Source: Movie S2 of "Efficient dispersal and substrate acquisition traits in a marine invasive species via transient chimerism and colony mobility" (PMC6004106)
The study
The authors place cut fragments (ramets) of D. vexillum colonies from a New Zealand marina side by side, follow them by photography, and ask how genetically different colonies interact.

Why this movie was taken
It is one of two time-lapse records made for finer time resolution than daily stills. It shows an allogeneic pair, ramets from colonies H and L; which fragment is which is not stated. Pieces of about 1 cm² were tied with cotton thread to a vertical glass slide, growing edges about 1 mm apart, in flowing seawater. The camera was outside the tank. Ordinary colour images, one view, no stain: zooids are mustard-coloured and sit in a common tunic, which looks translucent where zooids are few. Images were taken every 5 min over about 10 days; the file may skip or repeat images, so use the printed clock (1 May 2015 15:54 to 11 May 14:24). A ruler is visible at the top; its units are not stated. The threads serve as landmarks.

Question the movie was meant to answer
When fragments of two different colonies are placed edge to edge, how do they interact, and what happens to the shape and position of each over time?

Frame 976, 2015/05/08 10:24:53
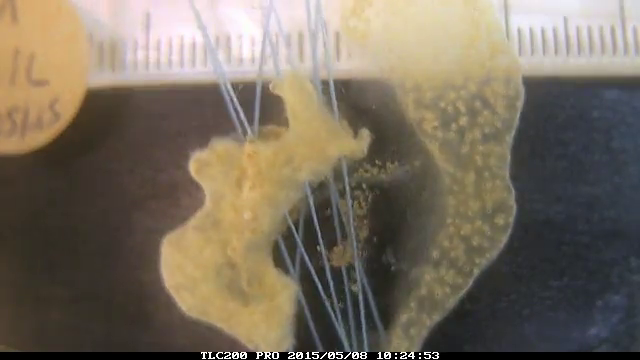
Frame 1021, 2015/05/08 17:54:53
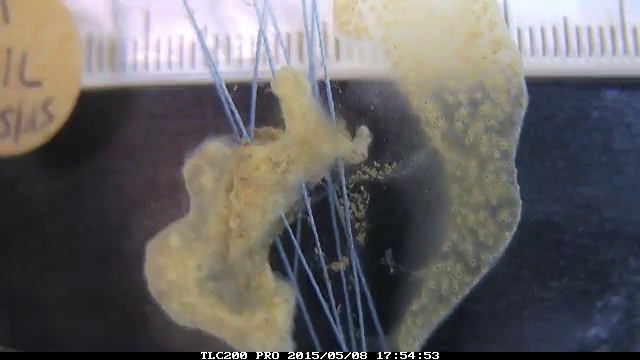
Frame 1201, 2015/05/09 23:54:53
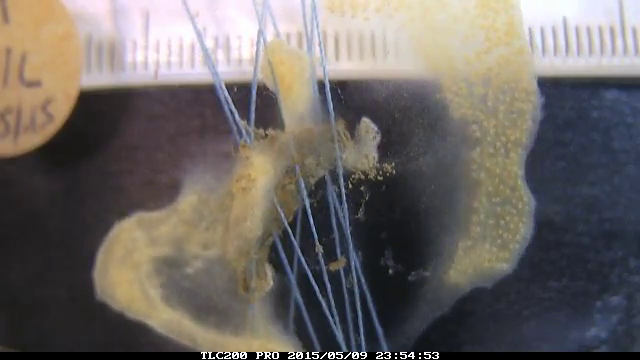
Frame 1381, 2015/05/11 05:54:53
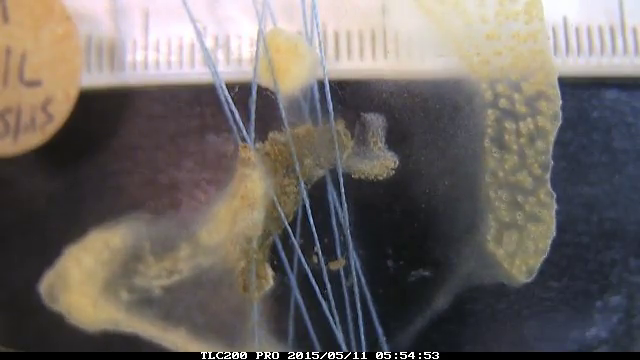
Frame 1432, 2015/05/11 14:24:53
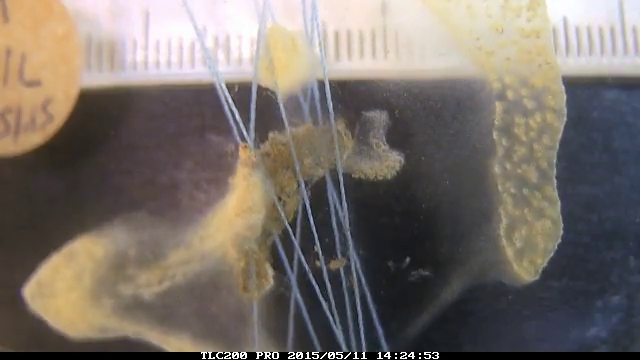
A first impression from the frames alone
Repeated colony-wide contractions whose intervals shorten from about 12 to 9 hours. Seen: at about 11:54 and 23:54 on 9 May, 10:24 and 19:54 on 10 May and 04:54 on 11 May, the zooids together lose their dark, siphon-like centres and look smaller. The margin is pulled in, and everything recovers within about an hour. Frames 1201 and 1268 catch this state beside relaxed frames 1186 and 1309. Successive intervals are about 12, 10.5, 9.5 and 9 h, each uncertain by about half an hour, so the spacing drifts and fits neither a daily nor a fixed tidal cycle. Similar tightenings near 23:24 on 6 May and 10:24 on 7 May were about 11 h apart. Known: ascidian zooids close siphons and contract when disturbed. Inference: a slow intrinsic colony rhythm (flushing, cleaning or a tunic contraction cycle) may be synchronising zooids through the tunic, without a Botryllus-like shared circulation. Five events are too few to prove a rhythm.

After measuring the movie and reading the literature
Sea squirt colonies contract together every several hours
In two time-lapse movies, whole pieces of carpet sea squirt repeatedly shut their openings and shrank for about an hour, mostly without the neighbouring piece doing so; no steady clock could be shown, and the trigger is unknown.

A didemnid colony is a sheet of tiny filter feeders in one shared tunic, with no vessels joining the zooids. The first reader saw the right-hand colony of the H x L pair clench five times near the end of the movie. All five are real. Siphon centres vanish across the visible field, zooids crowd together, and the margin pulls in by 8-11 pixels against a noise of 0.7, recovering within 0.5-1.5 hours. Threads and ruler hold still. Two earlier events are equally clear.

The claimed rhythm is weaker. The last four intervals shorten, 12, 10.5, 9.5 and 9 hours, but the one before them is 49.5 hours, and a smaller dip falls between late events. Such evenness is unlikely under random placement (0.2%) but unremarkable if the colony needs 6-8 hours to recover (4-12%). In the second movie, 12 clear contractions of the same kind are irregularly spaced. A clock is not shown.

The trigger is untested: there are no tank logs and no stimulus experiment. The neighbour is the best control. The left H x L colony shows no margin response at five of seven right events, joins one, and is unreadable at one beside a lighting step; it also contracts alone. In H x I before fusion, the right fragment stays open by eye in four of four left contractions, although its pit score dips at one of them. A tank-wide disturbance therefore does not explain most events. An internal trigger or a local touch could.

That control gave a further lead. Once the H and I tunics have joined, the right fragment closes with the left in five of five contractions viewed. Just before the first, the left and the joining lobe are closing while the far right lobe is still open. Fusion may thus join two genotypes into one contracting unit. But this is one pair, scored after the fact and not blind, and a shared disturbance cannot be excluded. Side-to-side correlation remains 0.61 during separation and 0.25 when apart, so I do not claim that separation uncouples them. I put the idea at 0.3.

The source text searched and Figures 2, S2 and S3 report none of this. The nearest paper opened describes coordinated contraction in Botryllus through excitable vessels; an older study of a didemnid tunic is recalled but unopened. I call this a new case of a known kind. Decisive tests: blind scoring of the original 5-minute images, then second-scale filming of fused and unfused pairs with a light touch on one side.

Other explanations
1. Tank-wide disturbance (flow, light, handling, feeding): explains simultaneous closure and possibly 766-772 and the joint events in fused H x I. Against: the neighbour stays relaxed at 5 of 7 H x L events and 4 of 4 pre-fusion H x I events; no light step at the five late events. About 15% as the main cause; cannot be tested against logs.
2. Local mechanical trigger (animal or debris touching one piece): explains one-sided, irregular events. Against: the even spacing of the last five. Not excluded, about 20%.
3. Tidal or daily entrainment: event phases drift through the cycle, but n=7 is weak. About 5%.
4. Imaging artefact: ruler sharpness has a regular sawtooth of about 5 h, probably codec keyframes (inference), running all through the record. Margin and zooids move while ruler and threads do not. About 1%.
5. A strict oscillator that is speeding up: fits the last five events only. Against: the 49.5-h gap and the irregular H x I series. About 10%, within the 20% given for an oscillator.

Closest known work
- PMC9720745 (opened by search passages), Botryllus schlosseri: periodic but usually non-rhythmic siphon closures, ampullae contracting simultaneously through a colony, and an excitable vascular network with pacemaker properties. Same: coordinated contraction of a colony. Left as new: hours-apart, roughly hour-long whole-piece contractions in D. vexillum, a species without colonial vessels, in 2 of 2 movies.
- Mackie & Singla 1987, impulse propagation and contraction in the tunic of a didemnid (Diplosoma): recalled from memory, not found in the searches, not opened. If as remembered it narrows the novelty a good deal. A lead only.
- PMC1502136 (abstract only): rhythmic body contractions of the sponge Tethya; another phylum.
- PMC10649753 (abstract only): active tunic contraction in the solitary ascidian Halocynthia.
- PMC6821838, PMC3269411 (abstract openings only): D. vexillum fusion and chimerism; no contraction mentioned there.
- PMC6004106 (source, opened in part): no report found.

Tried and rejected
- Siphon-pit score in the main movie: too coarse, did not pick out the events visible by eye; margin tracking and pattern deviation were used instead.
- Yellow-area signal: dominated by lighting steps.
- Tile scores in H x I: change almost everywhere, useless for counting events.
- Left-margin peaks at 835, 865, 880 in H x L, and H x I margin peaks near 454-469, 547 and 979-988: at or near lighting steps or edge jumps, not counted.
- Autocorrelation of H x I area: weak bumps at about 5-8 h, which the 6.5-h median filter can itself create; no period claimed.
- Tidal and daily phase tests: negative, low power.
- Decoupling on separation: not supported by the correlations (0.61 and 0.25), claim dropped.

